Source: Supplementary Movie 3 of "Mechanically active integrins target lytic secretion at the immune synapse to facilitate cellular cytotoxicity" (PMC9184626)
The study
The authors use patterned surfaces, force sensors and killing assays to ask what sets the place where cytotoxic T lymphocytes (CTLs) release their lytic granules within the contact they form with a target (the immune synapse).

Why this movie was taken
It is an example from the micropatterning experiments. Mouse OT-1 CTLs sit on glass stamped with spots about 2 µm wide in a 10 µm square grid. This is the "ICAM-spot" surface: spots carry ICAM-1, the ligand of the integrin LFA-1, and the glass between them is coated with the antigen (pMHC) recognised by the T cell receptor. Red is fluorescent streptavidin marking the spots. Cyan is pHluorin-Lamp1, a granule reporter quenched inside acidic granules and visible when a granule fuses with the cell surface. Grey is brightfield. Single-panel confocal time-lapse; printed clock in M:SS runs from 5:21 to 14:38, about 14 s per frame. Scale bar 2 µm.

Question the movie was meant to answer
Does a CTL on this surface release granules during the recording, and if so, when and where relative to the spots?

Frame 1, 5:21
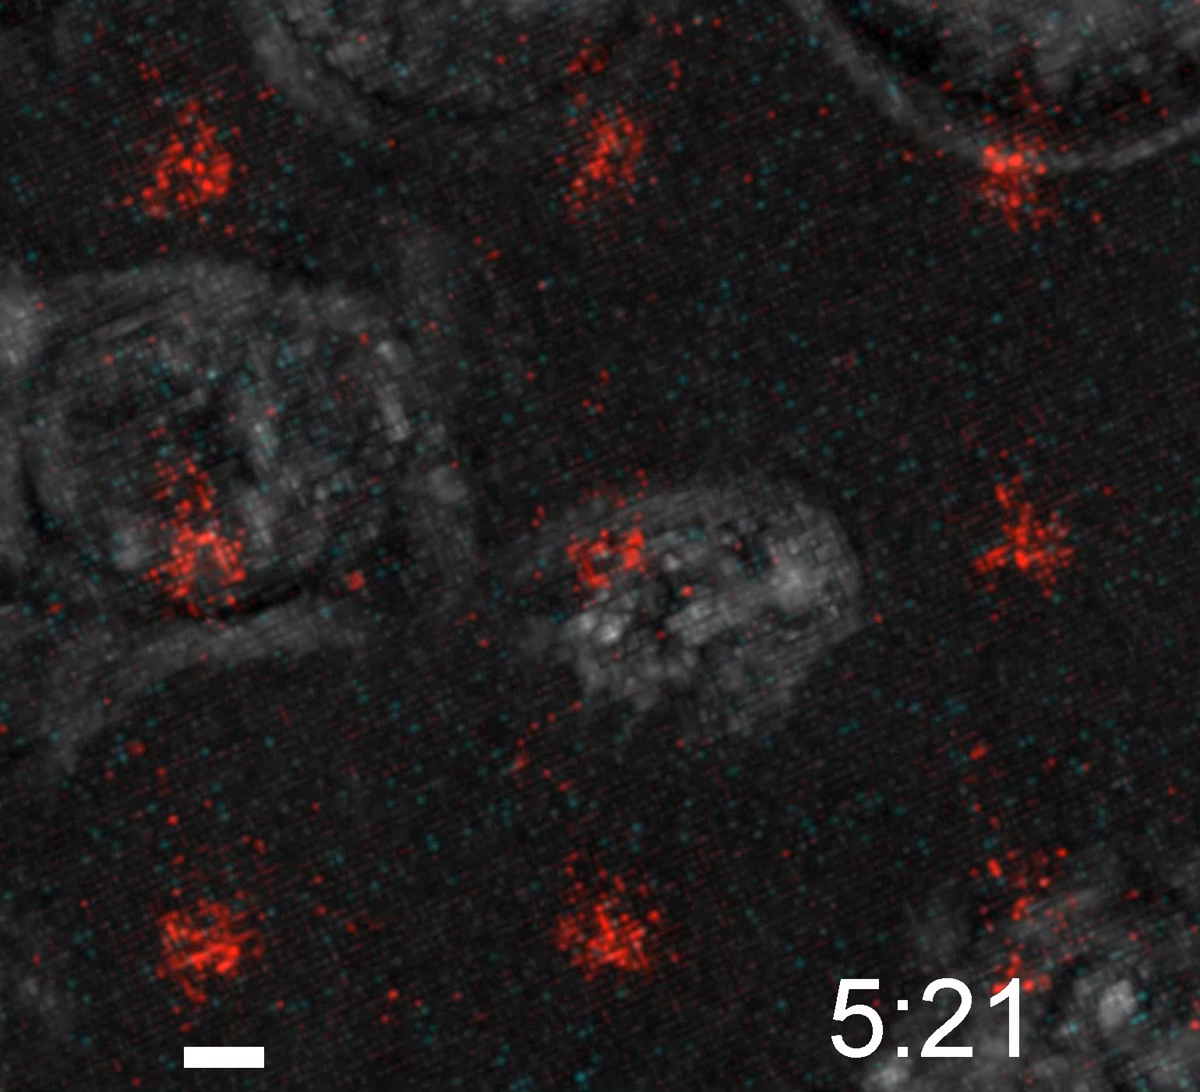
The OT-1 CTL kills by moving acidic granules of perforin and granzymes to its contact with a target and fusing them there. Two receptors govern that contact: the T cell receptor reads pMHC and triggers calcium and cytoskeletal signalling, while LFA-1, bound to ICAM-1 and pulled by actin, provides adhesion and bears force. In a classical synapse, known from other work, LFA-1 forms a ring around central TCR, and the centrosome brings granules up to the membrane. Here the stamped glass separates the ligands, so antigen is available across the surface but ICAM-1 only in islands about 10 µm apart. This asks whether TCR engagement alone permits fusion, or whether the site must also have engaged integrin.

At 5:21 the central CTL, roughly 8 µm across, covers a single ICAM-1 spot lying under one side of the cell, with the rest of its footprint over antigen-coated glass. It therefore probably has access to both ligands, though receptor engagement itself is unlabelled. Its coarse brightfield texture shows organelles, but cannot identify granules. pHluorin-Lamp1 shows only scattered speckle, as dense on bare glass as under cells, so no fusion is detectable yet: any granules are presumably still acidic and quenched. Neighbouring CTLs also overlie spots and look equally silent.

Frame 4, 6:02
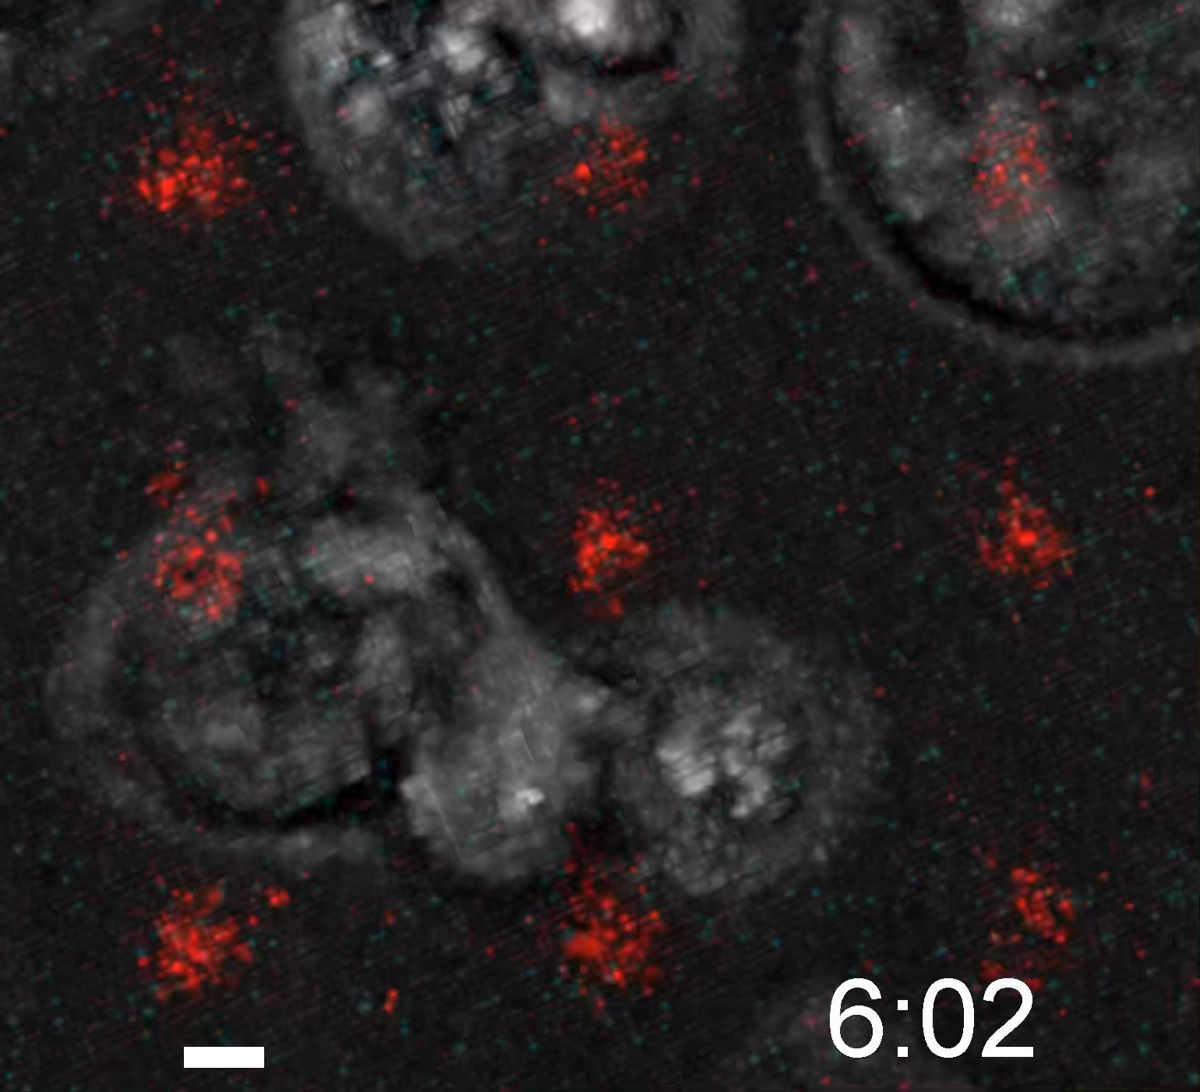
The central CTL is crawling rather than settling into a fixed synapse. It slides off its ICAM-1 spot, which lies at its margin by 5:49 and is clear of the cell by 6:02. The cell body moves about 4 µm in 41 s, a typical T cell crawling pace. Any LFA-1 bonds to that spot were therefore weak or quickly released, and the cell now sits mostly on antigen-coated glass between spots. In other work, strong TCR signalling slows or arrests T cells, so this one has probably not received a sustained stop signal, though calcium and receptor engagement are unseen.

The left neighbour stays over its own spot while a lobe, probably its protrusion, pushes against the central CTL; brightfield cannot exclude a trailing part of the central cell. The CTL beyond, toward the upper right, spreads or moves fully over its spot.

pHluorin-Lamp1 remains at background speckle in all of them, so neither covering a spot nor leaving one has yet been accompanied by detectable granule fusion.

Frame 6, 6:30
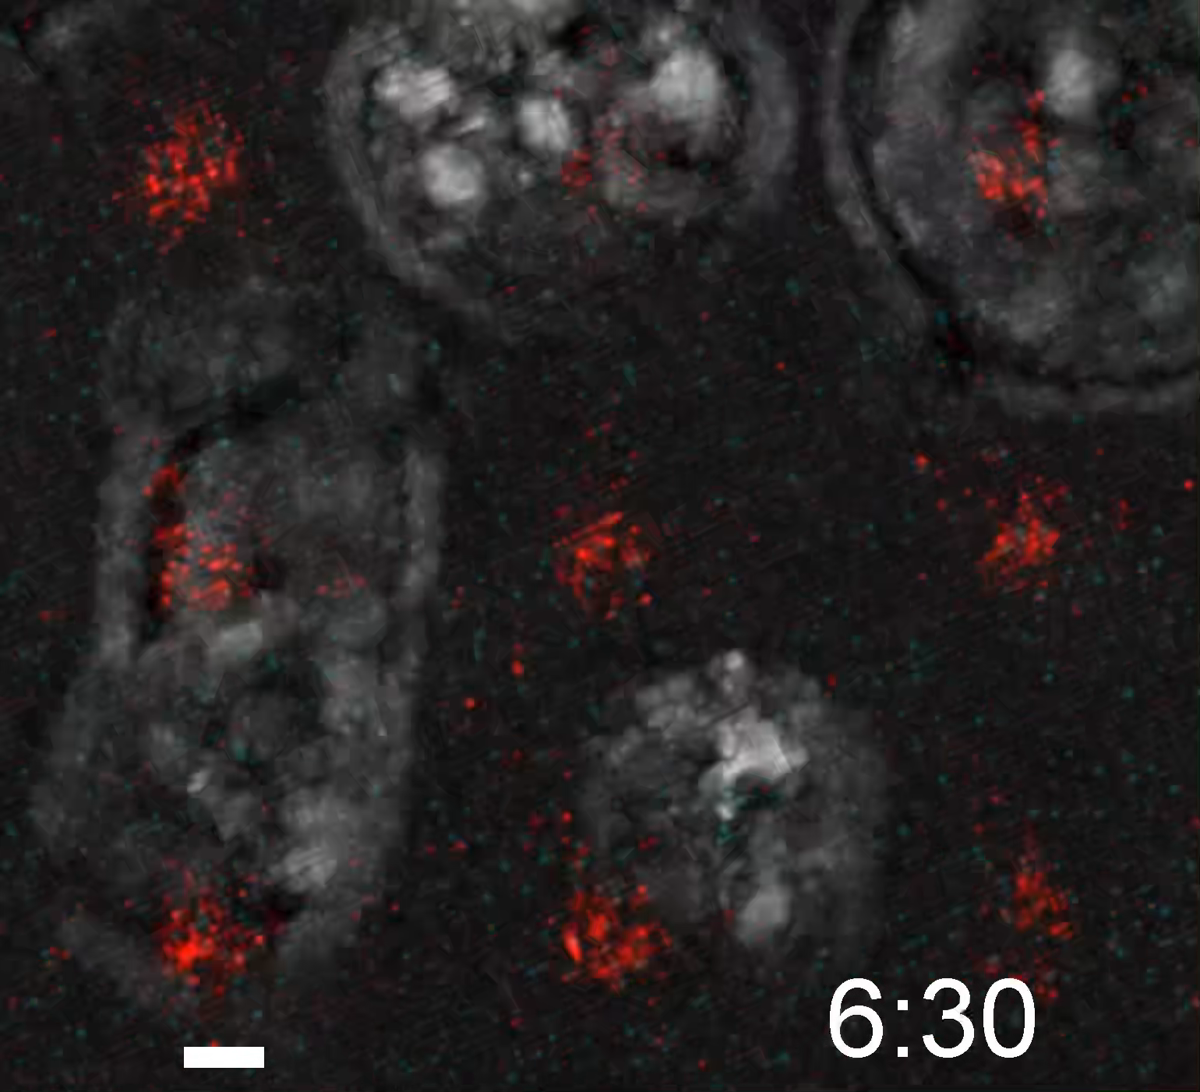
The left CTL is remodelling its contact fastest, which argues for continued exploration rather than a locked synapse. The lobe that pressed on the central CTL stays with this neighbour when the two separate at 6:16, so it is probably not the central cell's trailing part. By 6:30 the left-hand cell body has stretched to about 18 µm and spans two ICAM-1 spots. LFA-1 anchorage at both could support such a stretch, but two overlapping cells would look similar.

Freed from that contact, the central CTL slows, shifting only about 1 µm in 28 s, and its margin now reaches the next ICAM-1 spot. Its organelles regroup, though a change in focal height could contribute. The upper CTL moves further over its own spot.

A faint pHluorin-Lamp1 patch beside the central cell's organelles barely exceeds the speckle and appears only at 6:30, so I would not call it fusion. Gaining access to ICAM-1 has not yet produced clear secretion.

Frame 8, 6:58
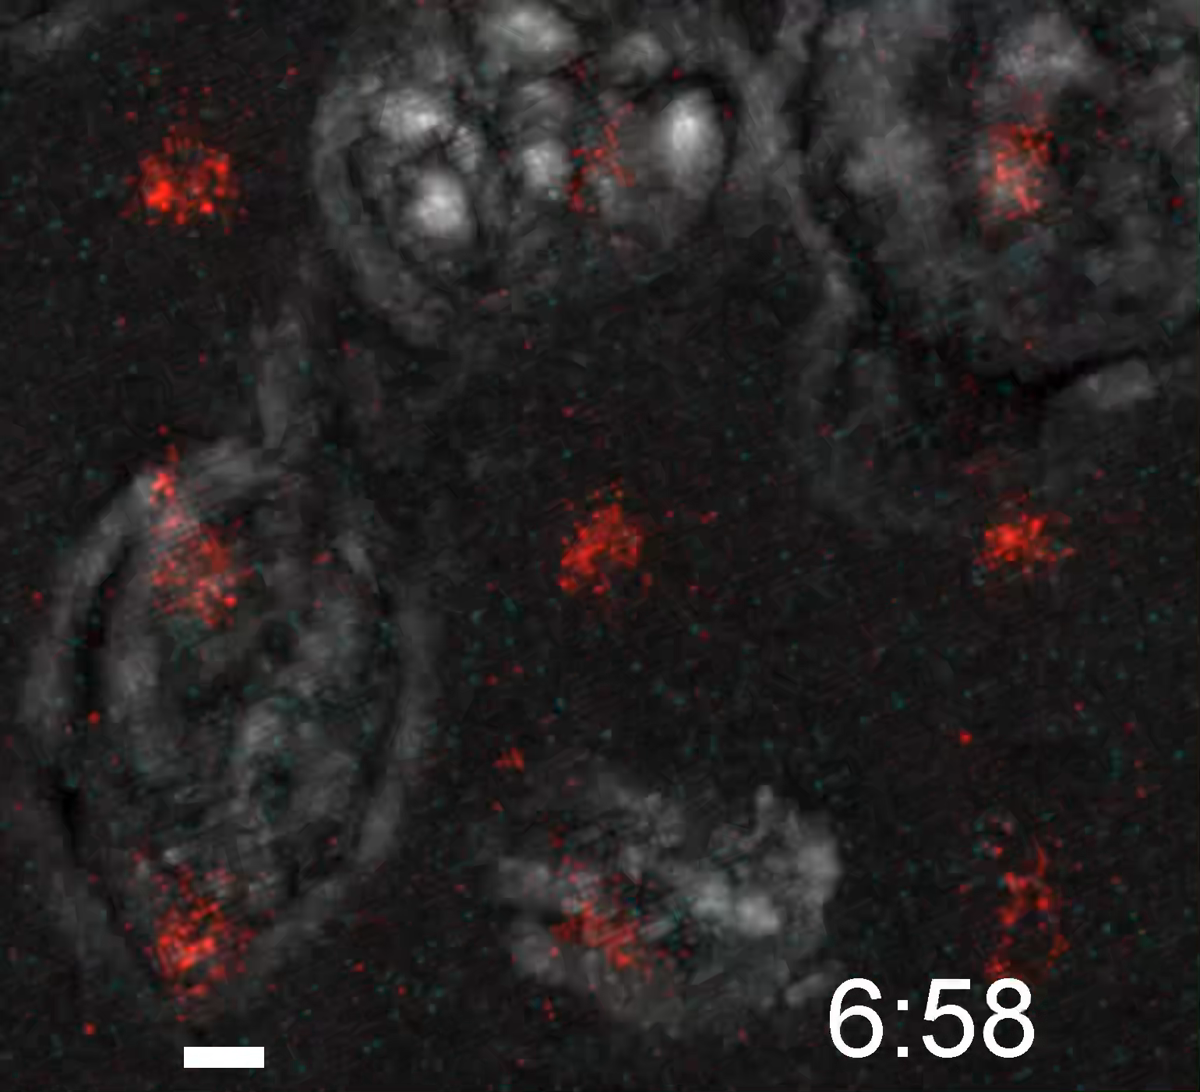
The central CTL has turned and moved onto an ICAM-1 spot, so its contact now probably offers LFA-1 a ligand under the cell as well as antigen around it. At 6:44 the cell is compact and only touches the spot with its margin. By 6:58 its body has shifted 2-3 µm toward the spot and covers it with a ragged, widened footprint, its coarse organelles mostly to one side. This fits integrin capturing the edge and actin pulling the body over, but chance crawling would look similar.

The left CTL shortens from about 18 to 14 µm and becomes a smooth spindle with an ICAM-1 spot near each end, trailing a thin process. Its single outline favours one cell over two overlapping ones and fits anchorage at both spots. The upper-right CTL extends a faint, thin veil, probably a lamella, toward the spot below it.

pHluorin-Lamp1 still shows no distinct, lasting patch, so arriving on ICAM-1 has not yet brought detectable fusion.

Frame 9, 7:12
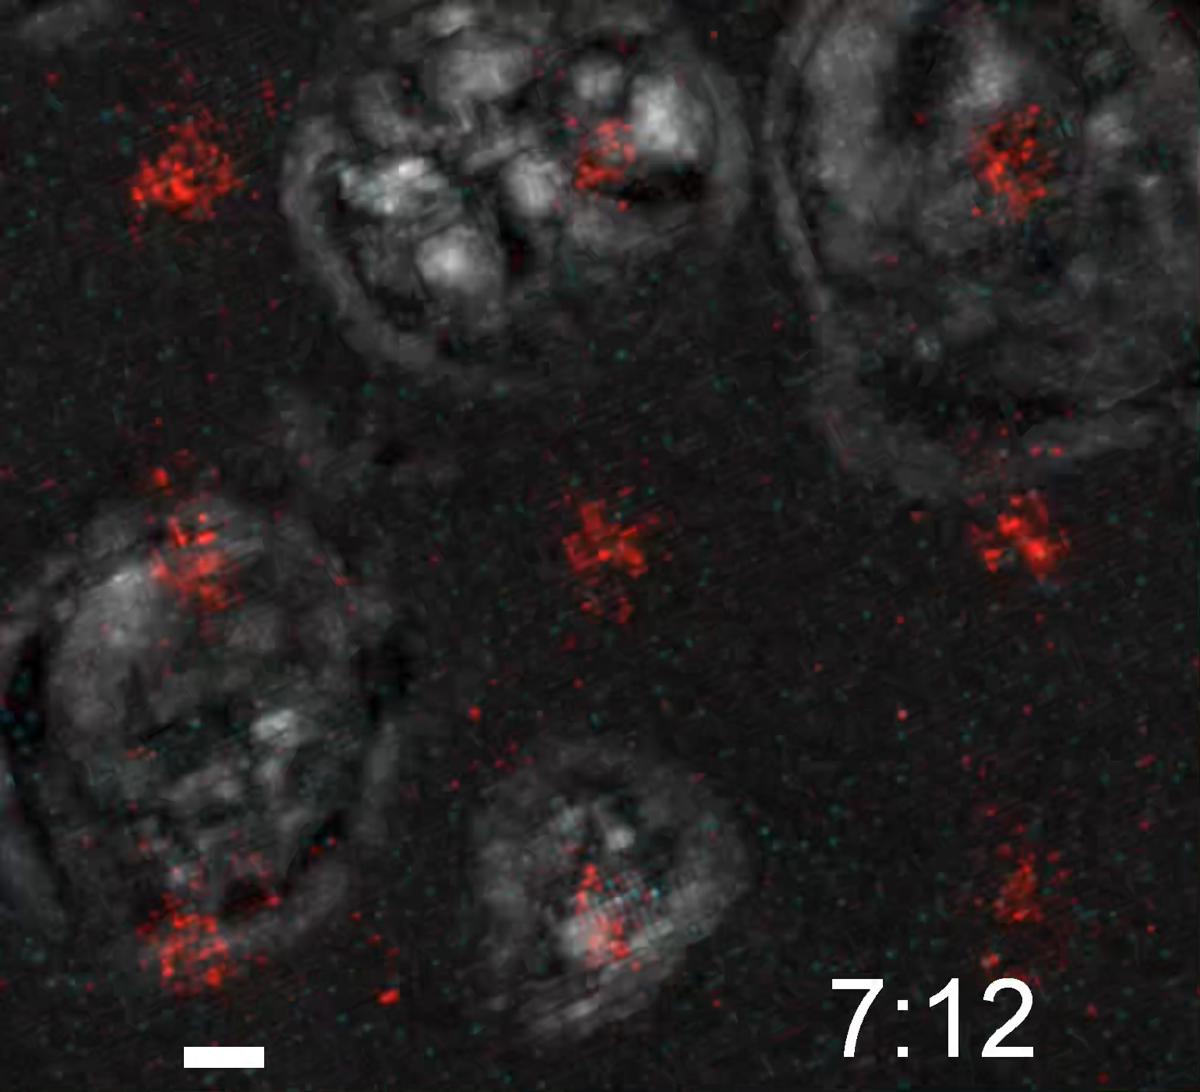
The central CTL is compacting and centring itself over the ICAM-1 spot, though it is still moving. In 14 s its ragged footprint becomes a nearly round contact about 7 µm across with a smooth rim. The cell body shifts another 2 µm, bringing the spot well inside the contact, and its coarse organelles, offset to one side at 6:58, now lie around and over the spot. This looks like early polarisation: LFA-1 probably holds the cell there while the surrounding antigen engages TCR, and the centrosome may be drawing organelles inward, though neither is labelled and a focus change could add to the effect.

A few pHluorin-Lamp1 points appear among those organelles, right beside the spot. They are a little denser than background speckle, so they could be the start of fusion, but they are too faint to establish it.

The left CTL keeps shortening, to about 12 µm, and its thin process fades, probably retracting, while both ICAM-1 spots stay near its ends. The upper-right CTL's veil has become a defined margin almost touching the spot below.

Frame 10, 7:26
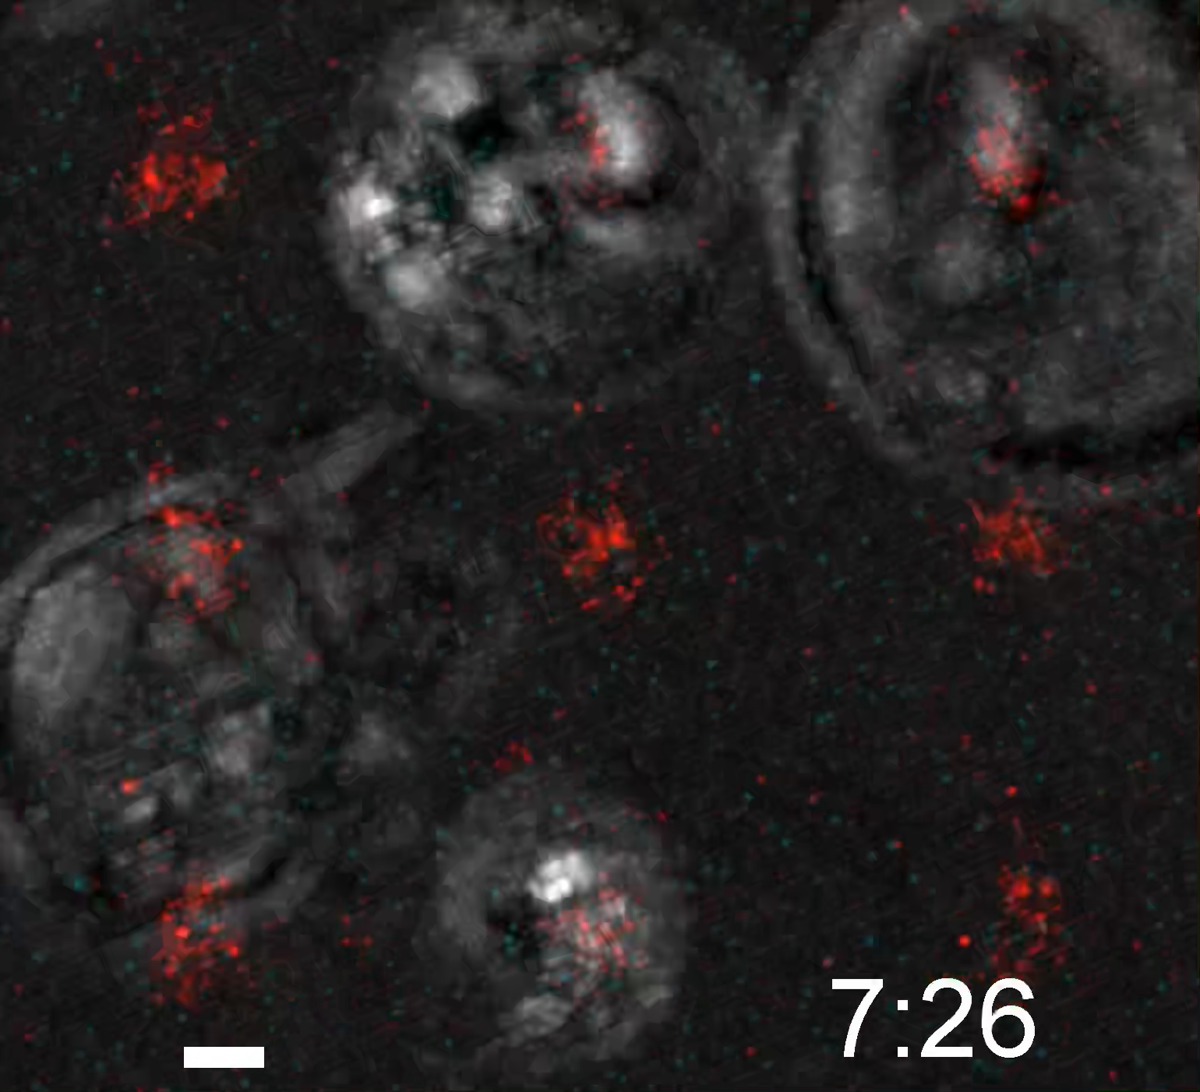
The central CTL keeps its hold on the ICAM-1 spot while its interior reorganises, and its body drifts only about 1 µm. The spot remains inside a slightly smaller, rounder contact of 6-7 µm. The cell's scattered organelles have condensed into a compact cluster beside the spot, with more coarse material on its other side. This would fit centrosome-led gathering of organelles near an integrin-anchored site, though focus can also sharpen such texture and nothing identifies these as lytic granules.

The faint pHluorin-Lamp1 points seen there at 7:12 have not brightened into a patch, so they still cannot be called fusion. No other CTL shows a distinct signal.

The left CTL resumes exploring: a straight, thin process reaches toward the upper CTL and a faint veil, probably a lamella, spreads toward the central cell. The upper CTL rounds up and shuffles its large vesicles while staying over its spot. The upper-right CTL's margin has not advanced onto the spot below.

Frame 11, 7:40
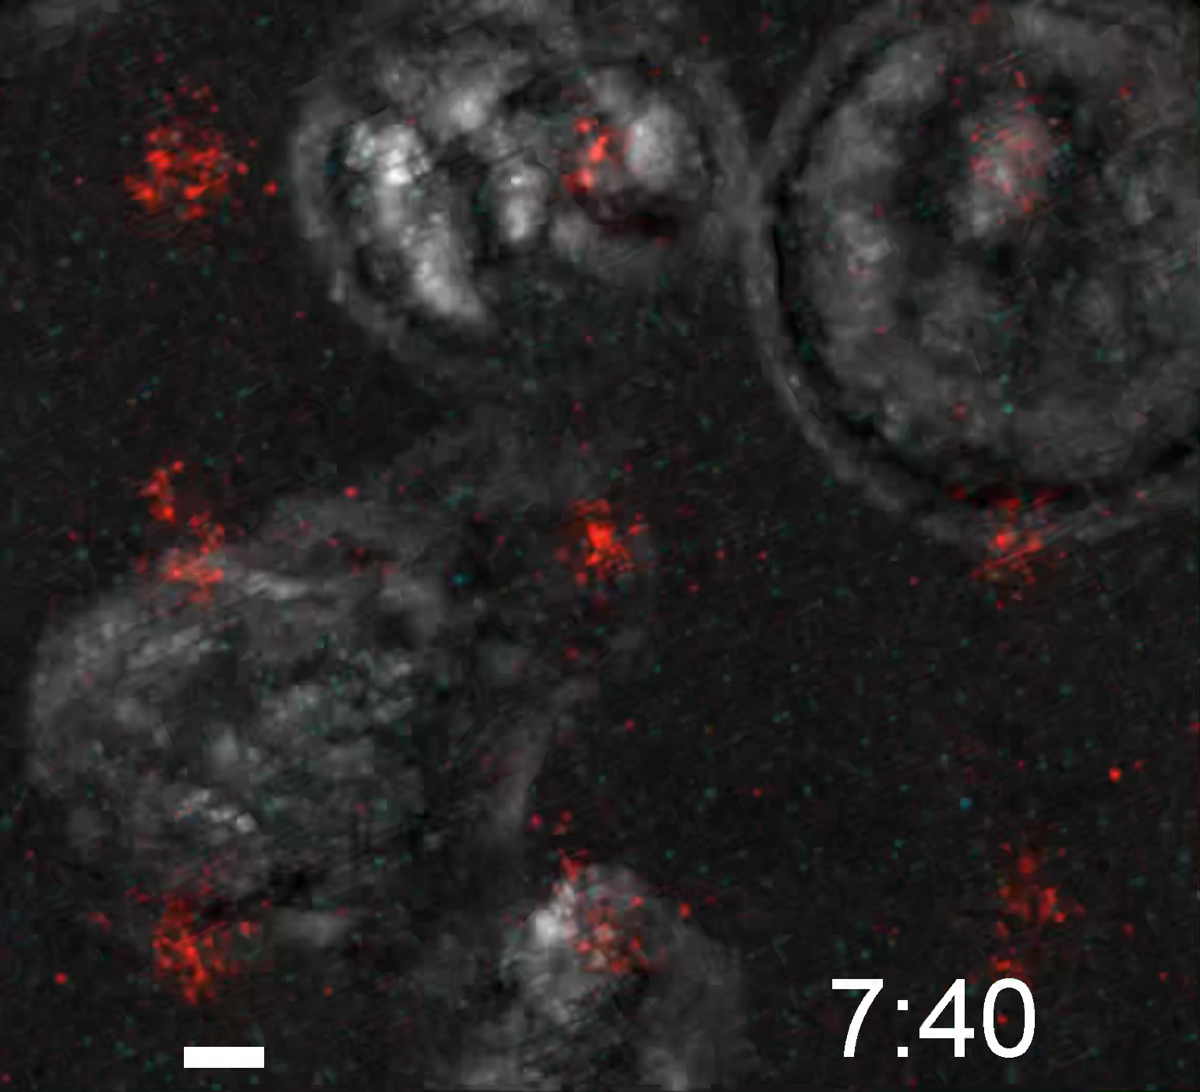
The central CTL is letting go of its ICAM-1 spot, so the hold described at 7:12 and 7:26 was transient. In 14 s its rear margin retreats about 2 µm and the body moves away from the left CTL's veil. The spot ends up near that margin, with some coarse organelles still beside it. Actin-driven crawling probably outpaced LFA-1 bond formation, which argues against a settled synapse here.

The left CTL gives up its two-spot stretch: its straight process is gone, its body gathers into a broad, granular contact mostly between the two spots, and the faint veil spreads toward the empty ICAM-1 spot on its other side, probably a lamella choosing a new direction. The upper CTL withdraws its lower margin while keeping its spot. The upper-right CTL now pushes its rim onto the spot below and against the upper CTL.

pHluorin-Lamp1 shows only isolated specks, so the organelle cluster seen at 7:26 has not led to detectable fusion.

